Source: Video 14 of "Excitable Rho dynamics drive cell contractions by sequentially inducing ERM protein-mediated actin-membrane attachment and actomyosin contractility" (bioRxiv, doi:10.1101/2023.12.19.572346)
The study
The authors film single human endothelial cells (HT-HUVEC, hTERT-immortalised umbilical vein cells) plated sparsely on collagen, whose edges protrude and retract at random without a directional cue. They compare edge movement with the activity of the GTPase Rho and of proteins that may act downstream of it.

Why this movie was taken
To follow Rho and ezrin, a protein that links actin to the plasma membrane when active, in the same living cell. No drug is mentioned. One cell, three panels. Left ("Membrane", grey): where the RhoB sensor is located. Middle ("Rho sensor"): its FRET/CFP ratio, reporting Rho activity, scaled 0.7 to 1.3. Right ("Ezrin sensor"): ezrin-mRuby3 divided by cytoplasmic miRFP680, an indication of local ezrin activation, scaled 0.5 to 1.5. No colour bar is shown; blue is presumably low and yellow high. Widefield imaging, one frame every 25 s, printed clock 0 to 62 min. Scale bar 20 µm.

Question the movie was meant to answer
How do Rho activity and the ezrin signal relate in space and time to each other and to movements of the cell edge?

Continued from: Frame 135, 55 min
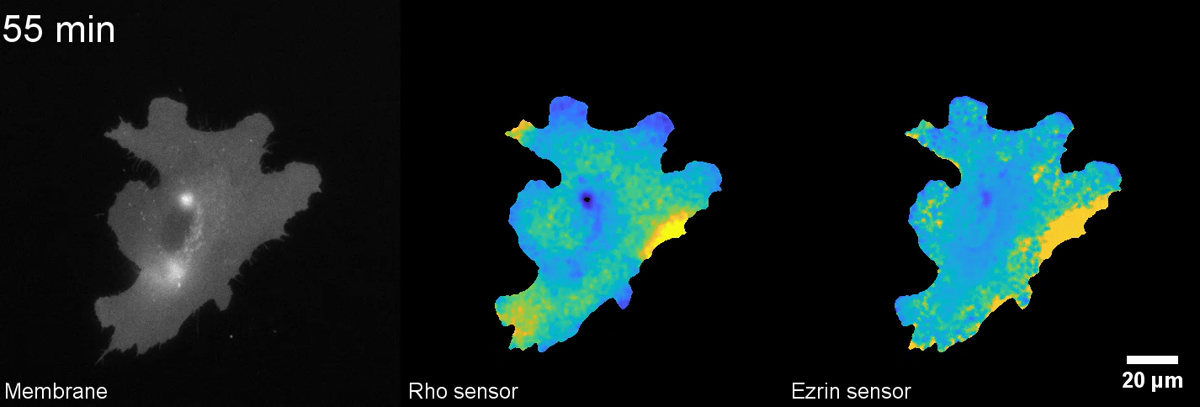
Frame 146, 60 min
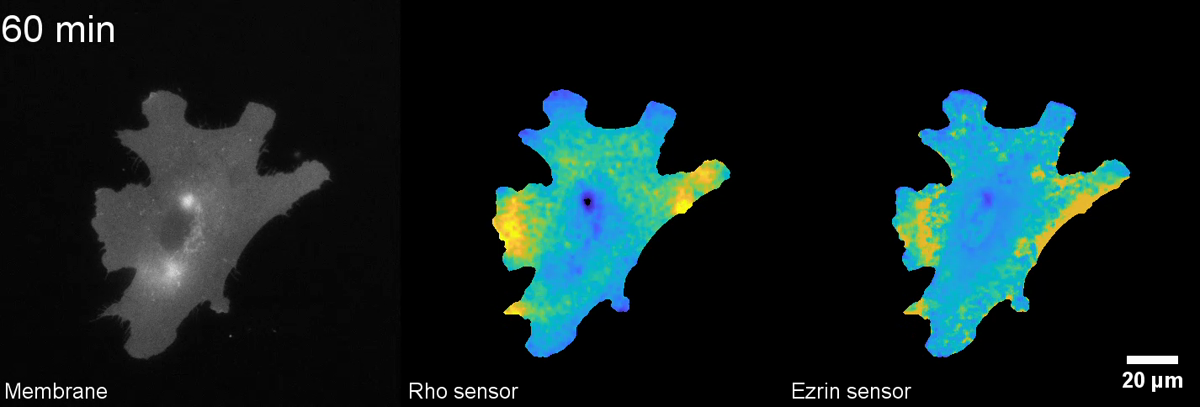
The lobe beside the nucleus completes the switch suggested at 55 min. Rho builds diffusely behind its advancing low-Rho rim, then intensifies and reaches the margin by 60 min as the edge turns jagged. Clear retraction has not followed. Ezrin is sparse in the lobe at first, spreads as patches behind the rim at 57 to 58 min after Rho has risen there, and reaches the margin roughly a minute behind Rho, so Rho leads here.

Beyond the nucleus, diffuse Rho condenses into a corner knob by 57 min and saturates there by 58 min. The knob then shrinks to a spike by 60 min, consistent with myosin tension pulling it in. Ezrin stays low to patchy until about 59 min, so Rho clearly leads in this knob too. A low-Rho lobe, probably Rac-driven, grows beside it.

Along the broad lobe, the contracted corner smooths into a concave margin, while Rho shifts into the neighbouring arm, which narrows. Ezrin lingers along the margin Rho has left, supporting slower decay. The small Rho-rich spike at the opposite end loses both signals by about 57 min, then regrows as a blunt low-Rho protrusion.

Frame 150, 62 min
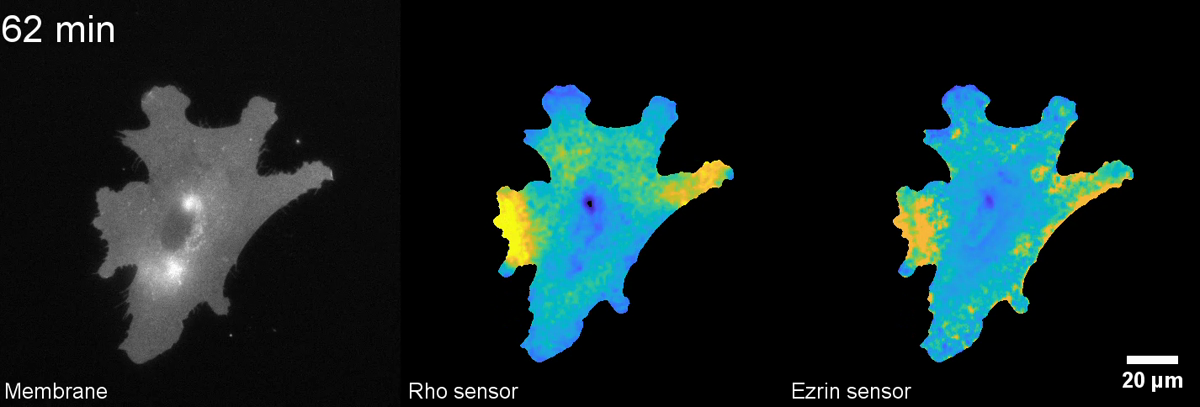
The lobe beside the nucleus concentrates its contractile signal at the edge. Rho, spread through the lobe at 60 min, saturates along the jagged margin by about 61 min and drops slightly farther back. The margin has barely moved, so myosin tension is probably building against adhesions, and the movie ends before any clear retraction. Ezrin fills in from patches over the same interval, trailing slightly and reaching farther back than the Rho strip.

The spike beyond the nucleus is fully pulled in by 62 min and loses Rho and most ezrin together, while the low-Rho lobe next to it persists. In the broad lobe's arm, Rho extends toward the tip as the arm thins without shortening. Ezrin gains there and becomes patchier along the concave margin that Rho left earlier.

Over the hour, low-Rho edges protrude, and Rho at the edge peaks about a minute before the fastest retraction on average, with much longer build-up at some tips. Ezrin usually accompanies Rho and trails it by roughly half a minute to a minute, as expected downstream of Rho. Exceptions remain: it reaches high levels at only moderate Rho in some protrusions, stays low at some Rho-rich tips and can outlast Rho, so other inputs are possible.

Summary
Without a directional cue, this endothelial cell cycles its edge between low-Rho protrusion, probably Rac-driven, and Rho-rich contraction, probably by ROCK and myosin II. Neither Rac nor myosin is imaged here, but in the study's separate Rac-sensor movie Rac is high at advancing edges.

At 0 min Rho is highest in the narrow end, which retracts by 5 min, leaving probable retraction fibres. Other protrusions then switch in turn. The notch protrusion advances, gains a Rho focus by 22 min and contracts by 28 min. The lobe under the side arm does the same at 28–39 min, and the broad lobe's upper finger at 36–43 min. Rho moves around the lobe beyond the nucleus at 42–47 min, settling in a corner that contracts by 51 min. Margins that lose Rho often protrude again, as above the side arm from 34 min. At 62 min the lobe beside the nucleus is Rho-saturated but has not clearly retracted.

Ezrin joins most strong Rho zones, usually slightly later, and is mostly low at advancing rims. The contracting sites keep changing, so the cell changes shape without lasting polarity.

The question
Largely answered for this cell. Rho and edge movement are tightly related: along the edge, Rho correlates with retraction (r about 0.55), best about a minute beforehand, and at stalled tips it builds for several minutes first (12–22, 46–51 min). It persists during retraction, while fast-advancing edges almost never have high Rho (about 1%, against 42% of fast-retracting edge). Elsewhere, high RhoA activity also preceded retractions in fibrosarcoma cells [PMC8942371]. The exact lead may vary: in another cell of this study, average Rho peaks slightly after the fastest edge movement.

Ezrin follows Rho in space and, on average, in time. Edge Rho and ezrin correlate at about 0.65, with ezrin trailing by 0.4–1.2 min throughout the movie, and about three quarters of Rho-rich periphery is also ezrin-rich. Ezrin too marks retraction (high on about half of fast-retracting edge, 5% of fast-advancing edge), but less strongly than Rho. Rho leads clearly at 29–32, 52–54 and 57–60 min. At 25–28 and 49–51 min ezrin reaches high levels while Rho is moderate, although Rho is already rising. Ezrin sometimes outlasts Rho (28, 60 min). One cell, clipped scales, an ezrin display limit that drifts between frames, and no perturbation mean that order, not causation, is shown.

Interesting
1. Rho-rich tips can stall before collapsing: the broad lobe's knob gains Rho by 14 min but narrows only from 19 min. Adhesions may set this delay. Confidence: high for the delay, low for the cause. Test: image paxillin and myosin II, with ROCK inhibition.

2. Ezrin and Rho levels do not always match: some protrusions gain ezrin with only low to moderate Rho (25, 43 min), yet the side arm stays ezrin-poor as Rho rises (22–28 min). In vitro, the kinase LOK needs PIP2 binding to open ezrin before phosphorylating it [PMC5400502], so local PIP2 could set how strongly ezrin responds to Rho. Confidence: moderate for the mismatch, low for the cause; only about a tenth of ezrin-rich periphery has below-average Rho. Test: add a PIP2 probe, inhibit Rho or LOK/SLK, and use non-phosphorylatable ezrin and a membrane-mRuby3 control for thickness effects.

3. The bright perinuclear sensor pool, on one side of the nucleus at 0 min, lies on both sides by 47 min. Endosomes may be redistributing, or the nucleus turning. Confidence: moderate for the rearrangement, low for meaning; the low ratios at the bright spot in both sensors could be artefacts. Test: label endosomes, centrosome and nucleus, and compare their positions with protrusion sites.

